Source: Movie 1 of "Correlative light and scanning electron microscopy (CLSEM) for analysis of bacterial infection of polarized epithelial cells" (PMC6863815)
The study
The authors grow polarized epithelial cell layers on gold mesh grids coated with a carbon and formvar film, film bacterial infection live by fluorescence, then fix the cells and find the same places again by scanning electron microscopy.

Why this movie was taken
It is the live imaging part of the workflow, showing one grid hole chosen as the region of interest. Canine kidney MDCK cells express Lifeact-eGFP (green), which binds F-actin. Wild-type Salmonella enterica serovar Typhimurium, expressing mCherry (red), was added on the microscope stage. Single panel, spinning disc confocal, two colours merged; the grid hole, with a small notch in its left corner as landmark, contains many cells of the layer. There are about 40 frames, roughly 25 s apart; the printed clock (min:sec) runs from 00:00 to 16:30. Scale bar 20 µm.

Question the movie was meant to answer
Where are the bacteria relative to the host cells over time, and does the host F-actin signal change during infection, and if so, where and when?

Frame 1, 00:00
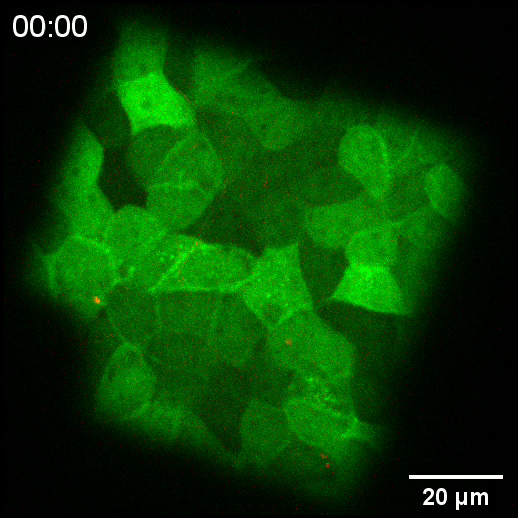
The MDCK cells form an epithelial sheet in which actin normally underlies the cell borders, braces the junctions and, in polarized cells, fills the apical microvilli. Lifeact-eGFP reports F-actin here, but unbound probe also fills the cytoplasm, and the large brightness differences between neighbours probably reflect expression level more than actin content. The experiment asks what happens when Salmonella reaches this surface. In other work, the bacterium docks and injects effectors through its SPI-1 type III secretion system. SopE, SopE2 and SopB activate Rho-family GTPases, driving Arp2/3-dependent actin assembly, while SipA and SipC act on actin directly. The resulting ruffles engulf the bacterium within minutes.

At this moment the layer looks largely unperturbed: F-actin runs as thin lines along many cell borders, and a few cells carry small puncta, possibly microvilli or other small actin structures cut by the optical section. Only a few mCherry signals stand out, one at the edge of a cell on the left side, a fainter one over a cell right of centre, and a small pair near the lower margin. None has an obvious actin cup or ruffle around it, so invasion is not yet evident. One optical plane cannot show whether these bacteria are attached, swimming just above, or already inside.

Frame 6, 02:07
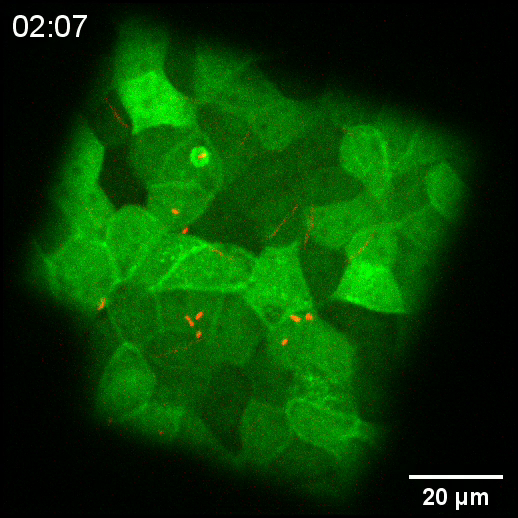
Salmonella is now reaching the epithelium in numbers, and one bacterium has triggered the first clear host actin response. It appears on a cell in the upper left by 00:50 and stays there. F-actin gathers beside it by 01:16, fills a compact patch by 01:41 and forms a ring about 4–5 µm across around it by 02:07. Such rapid, local assembly fits injected SPI-1 effectors driving a membrane ruffle, which this optical section probably cuts across. The rest of that cell's actin looks little changed, and a ring in one plane does not prove uptake.

Other bacteria hold position without a detectable actin response, including two nearby and the one right of centre seen at the start, which was therefore probably attached. Some contacts are brief: bacteria on two bright cells are gone one frame later. The thin streaks are probably bacteria swimming during the exposure. Staying put is thus not enough, so far, to trigger ruffling; docking or effector delivery may differ between bacteria.

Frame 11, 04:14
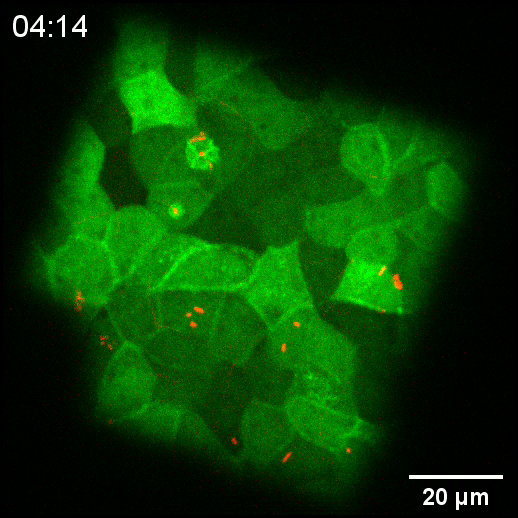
The first ruffle keeps growing, and a second bacterium has now triggered one in the adjacent cell. Around the first, F-actin spreads outward from about 4 to 7 µm across in two minutes, and its smooth ring becomes folded and ragged with dark gaps, as expected if sustained Rac/Cdc42–Arp2/3 signalling keeps pushing out membrane folds. That bacterium stays at the centre, but uptake remains unproven.

The second bacterium sat without detectable actin until 02:57. F-actin overlaps it by 03:23 and forms a ring about 3 µm across by 04:14. Its lag was thus longer than the first's, perhaps because docking or effector delivery was slower, so some "silent" contacts were only delayed. Its former companion at the nearby border has left, and bacteria in the lower middle shift position without actin recruitment, suggesting loose attachment.

By 04:14 further bacteria lie at the first ruffle's edge. In other work, ruffles trap passing Salmonella; whether these stay will test that here.

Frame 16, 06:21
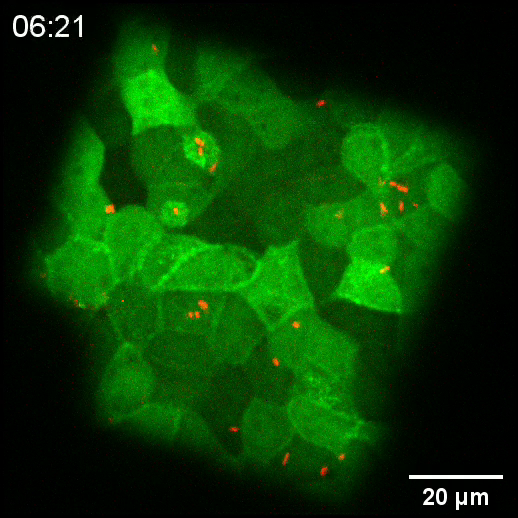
Both ruffles are still being pushed outward, and the older one now appears to be collecting bacteria. Around the second bacterium, F-actin spreads from about 3 to 6 µm across, repeating the first ruffle's expansion roughly two minutes later, so the lag probably lay in docking or effector delivery rather than in the host's ability to respond. The first ruffle throws out spiky folds around 04:39–05:04, then becomes a more compact oval about 8 µm long; its growth is levelling off.

The bacteria at its edge at 04:14 were gone by the next frame, so contact alone did not trap them. A newcomer seen beside the founder from 05:04, however, appears to remain through 06:21, with another at the rim. This fits cooperative invasion, in which raised folds snag near-surface swimmers, but uptake is unproven.

Elsewhere, bacteria gather over cells at the right without clear actin recruitment. The silent bacterium right of centre has crept about 5 µm and now lies over a dimmer neighbouring cell, so it was at most loosely attached, which may be why it triggered nothing.

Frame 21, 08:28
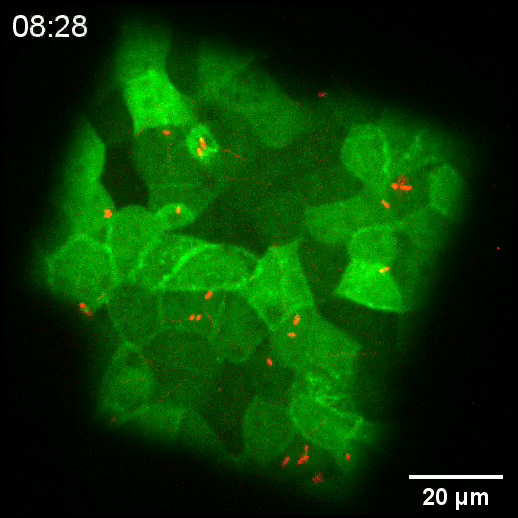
The two ruffles have stopped simply growing and are being reshaped while their F-actin stays nearly constant, which suggests that actin disassembly now roughly matches new assembly. Around the first pair, the ruffle holds its size, about 8–9 µm long through 08:28, and only narrows slightly as its actin shifts between one flank and the folds beside the bacteria. The second keeps its ring outline to 08:02 but widens along the nearby cell border from about 6 to 9 µm, hollows out, and by 08:28 is an arch with the founder on its rim. Sustained Rac/Cdc42 signalling with the folds spreading toward the border could explain this; folds leaning out of the optical plane could too.

Trapping is selective. The newcomer stays beside the founder, but the rim bacterium is gone by 07:11 and later arrivals by 08:02; two visitors to the second ruffle leave within a frame.

A bacterium settled since 06:46 on the dim cell next to the first ruffle's host recruits no visible actin, so the response has not crossed that border. The cluster at the right also remains silent.

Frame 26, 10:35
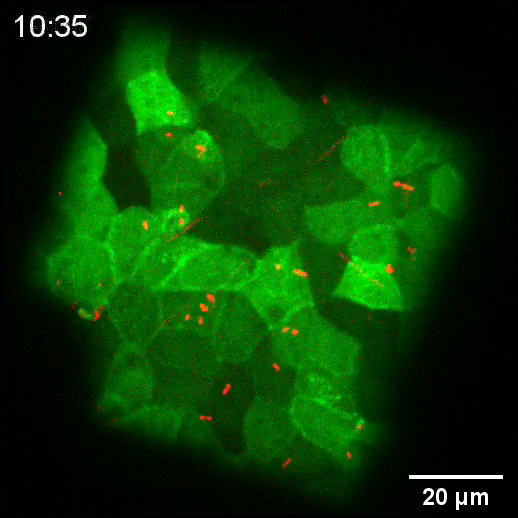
The two ruffles are now diverging: the older is subsiding while the younger holds its actin and draws together. Around the first pair, F-actin falls by about half between 08:53 and 10:35. Its edge bristles with spikes at 08:53–09:18 even as it shrinks, then smooths to a small loop beside the bacteria by 10:09, which is fading by 10:35. The bacteria remain clumped there, as expected if Rac/Cdc42 signalling is ending and the folds are closing, though uptake is still unproven. The curved outline of the host cell, last clear early in the movie, returns from 09:44; the cell may be bulging, or its surface may have shifted through the optical plane.

The second ruffle condenses without losing F-actin. Its arch, about 9 µm long and lying between the stationary founder and the cell border, becomes a ring about 7 by 5 µm by 10:35, with dark gaps that may be folds or forming macropinosomes. Another bacterium lies inside at 10:35, too recent to call trapped, whereas visitors beside the first ruffle at 09:44 have left.

A crescent of Lifeact signal appears beside bacteria at the layer's left margin by 10:09–10:35, possibly a third ruffle. Most other settled bacteria remain silent, including one on the bright upper-left cell since 09:18 and one on the cell beside the second ruffle since 10:09.

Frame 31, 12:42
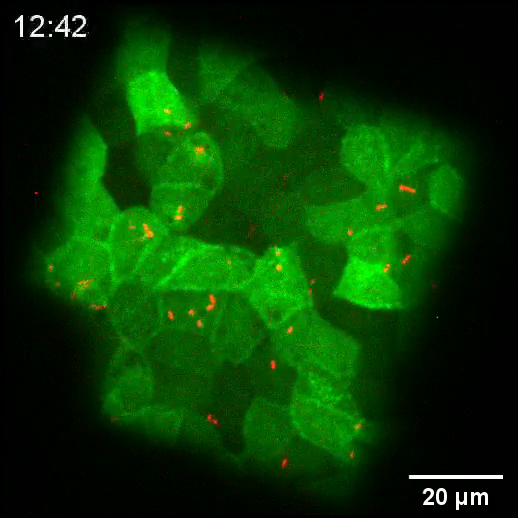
Both invasion ruffles are now collapsing around bacteria that stay behind. The first ruffle's remaining loop shrinks to faint traces by 12:42, with its bacteria still clumped. The second collapses faster: its ring contracts through 11:25 to a small patch at 11:51, and over 90% of its F-actin signal at 11:00 is gone by 12:42. Its companion bacterium has now stayed two minutes and drawn closer to the founder, which fits trapping. Ending Rac/Cdc42 signalling, perhaps through SptP, which reverses the actin changes after entry in other work (PMC2364654), could let the folds close and actin disassemble. That is the expected sequence for uptake, but one plane cannot show that the bacteria are enclosed.

The crescent at the left margin was probably not a third ruffle: after 11:00 it is replaced by a shifting patch of Lifeact signal and bacteria over the adjoining cell, with no stable ring, more like loose Lifeact-bearing material carrying bacteria.

On the cell beside the second ruffle, one bacterium has held since 10:09 and another since 11:00 without clear F-actin recruitment, so proximity to a ruffle has not spread the response across the border. The central group gains a member by 12:16; at 12:42 a faint smudge beside one of its bacteria may be the first actin there.

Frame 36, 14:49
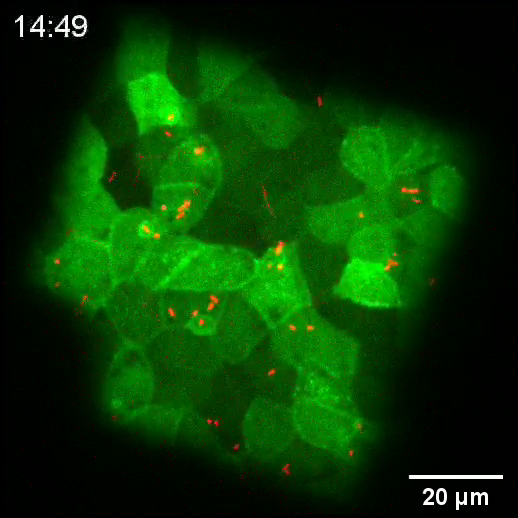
Salmonella has now triggered three new actin responses at contacts that had looked silent, while the two old ruffles stay largely dismantled around their bacteria. In the central group, F-actin is clear beside a single bacterium by 13:07, forms a patch by 13:32 and opens into a ring about 6–7 µm long by 14:49. Other bacteria on the same cell, only micrometres away, build no ring of their own, so the trigger probably depends on successful docking and effector delivery by one bacterium, not on the cell becoming generally responsive.

On the cell beside the second ruffle, F-actin gathers at one of the paired bacteria at 13:58, nearly four minutes after it settled, and forms a ring about 4 µm across by 14:49. On the bright upper-left cell, a bacterium in place since 09:18 gains a patch by 14:23, about 4 µm across by 14:49, a delay of about five minutes. Their earlier silence was thus delay rather than failure.

At the second site, more bacteria join the founder and companion from 14:23, after the ruffle collapsed, so a tall ruffle is evidently not required for clustering. The Lifeact-bearing patch with bacteria over the left marginal cell vanishes between 13:58 and 14:23, as loose material would.

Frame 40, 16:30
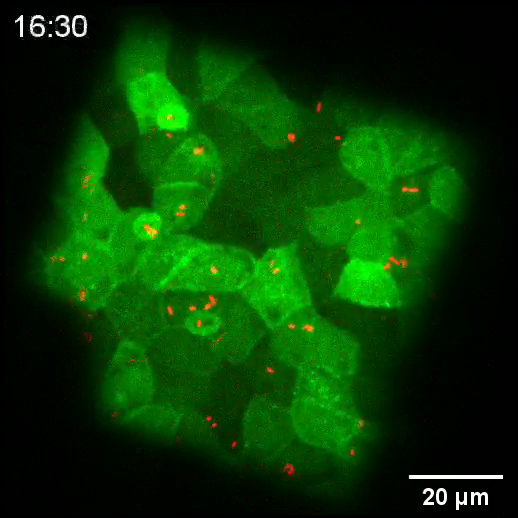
Salmonella's second wave of invasion ruffles is expanding on three cells at once. At the corner of the bright upper-left cell, the youngest ruffle spreads outward around its bacterium from about 4 µm across at 14:49 to 6–7 µm by 16:30. High probe expression and a thicker, bulging surface probably exaggerate its brightness.

On the cell beside the old second ruffle, the ring also widens, from about 4 to over 6 µm, and fills in. The partner bacterium outside it at 14:49 lies within the ruffle beside the founder by 15:39, as expected if spreading folds capture neighbours. The central ruffle grows more slowly, to about 7–8 µm, and its neighbours still lack rings.

At the collapsed second site, the cluster dwindles to about two bacteria, so the late arrivals were mostly loosely attached. Both old sites stay quiet. Ruffling is thus local, transient and asynchronous; whether the retained bacteria are internalized remains unresolved here, though SEM could show which are still exposed.

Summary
Salmonella triggers local, temporary actin remodelling in the MDCK layer. From other work, SPI-1 effectors probably drive it by activating Rho-family GTPases and Arp2/3-dependent assembly; in Lifeact MDCK cells, ruffles extend radially from the adhesion point over about 8 minutes (PMC10018140). At 00:00 the few visible bacteria have no rings. F-actin gathers beside the first responding bacterium at 01:16, forms a ring by 02:07 and spreads to about 8 µm by 06:21. An adjacent cell begins responding at 03:23. Both ruffles then hold their F-actin while changing shape; the first declines from 08:53, the second only after 11:00, and both have collapsed by 12:42 with bacteria still in place. This fits uptake followed by actin disassembly, but does not prove it. New ruffles begin at about 13:07 in the central cell, 13:58 beside the second site and by 14:23 in the bright upper-left cell; all three persist at 16:30. Some bacteria join ruffles and stay, while many leave. Most settled bacteria trigger no visible response, so invasion signalling appears confined to particular contacts and starts asynchronously.

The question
The movie answers the question partly. It shows clearly that host F-actin changes: Lifeact-eGFP gathers around individual bacteria in five cells, starting at 01:16, 03:23, about 13:07, 13:58 and by 14:23. The 04:14 frame shows two early ruffles, 08:28 their reshaping, 12:42 their collapse and 16:30 three new ones. Bacteria increasingly occupy positions over the layer, some within ruffles and many at contacts without rings. Their lateral positions are clear, but one optical plane cannot separate attached, hovering and internalized bacteria. SEM could reveal which remain exposed; z-stacks or inside/outside staining would test uptake.

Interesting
1. Bacteria on the same central cell behave differently: one gains a ring while close neighbours do not (16:30). Contacts elsewhere stay silent for nearly four minutes (beside the second site) or about five (bright upper-left cell) before responding. Effector delivery, rather than host competence, may limit invasion. I am fairly confident of the pattern, less of the cause. Test with SPI-1 reporters, effector-translocation assays and SPI-1 mutants.

2. The first two ruffles end differently. The first loses about half its F-actin gradually between 08:53 and 10:35; the second keeps its F-actin through four minutes of reshaping (ring, arch at 08:28, compact ring at 10:35), then loses over 90% between 11:00 and 12:42. Activating effectors and SptP may be balanced differently at each site. Confidence is low to moderate, because folds may cross the focal plane. Test with fast z-stacks, GTPase biosensors and sptP mutants.

3. The outline of the first two infected cells is visible at 00:00, weak at 04:14–08:28 and distinct again at 12:42; by 16:30 the border between them is sharper than at the start. Clear borders elsewhere show no matching dip and recovery, so focus drift across the whole field is unlikely. Ruffling might temporarily change cell height or redistribute border actin. Confidence is low to moderate; local film movement could contribute. Test with volumetric membrane imaging, a junction marker and uninfected controls.

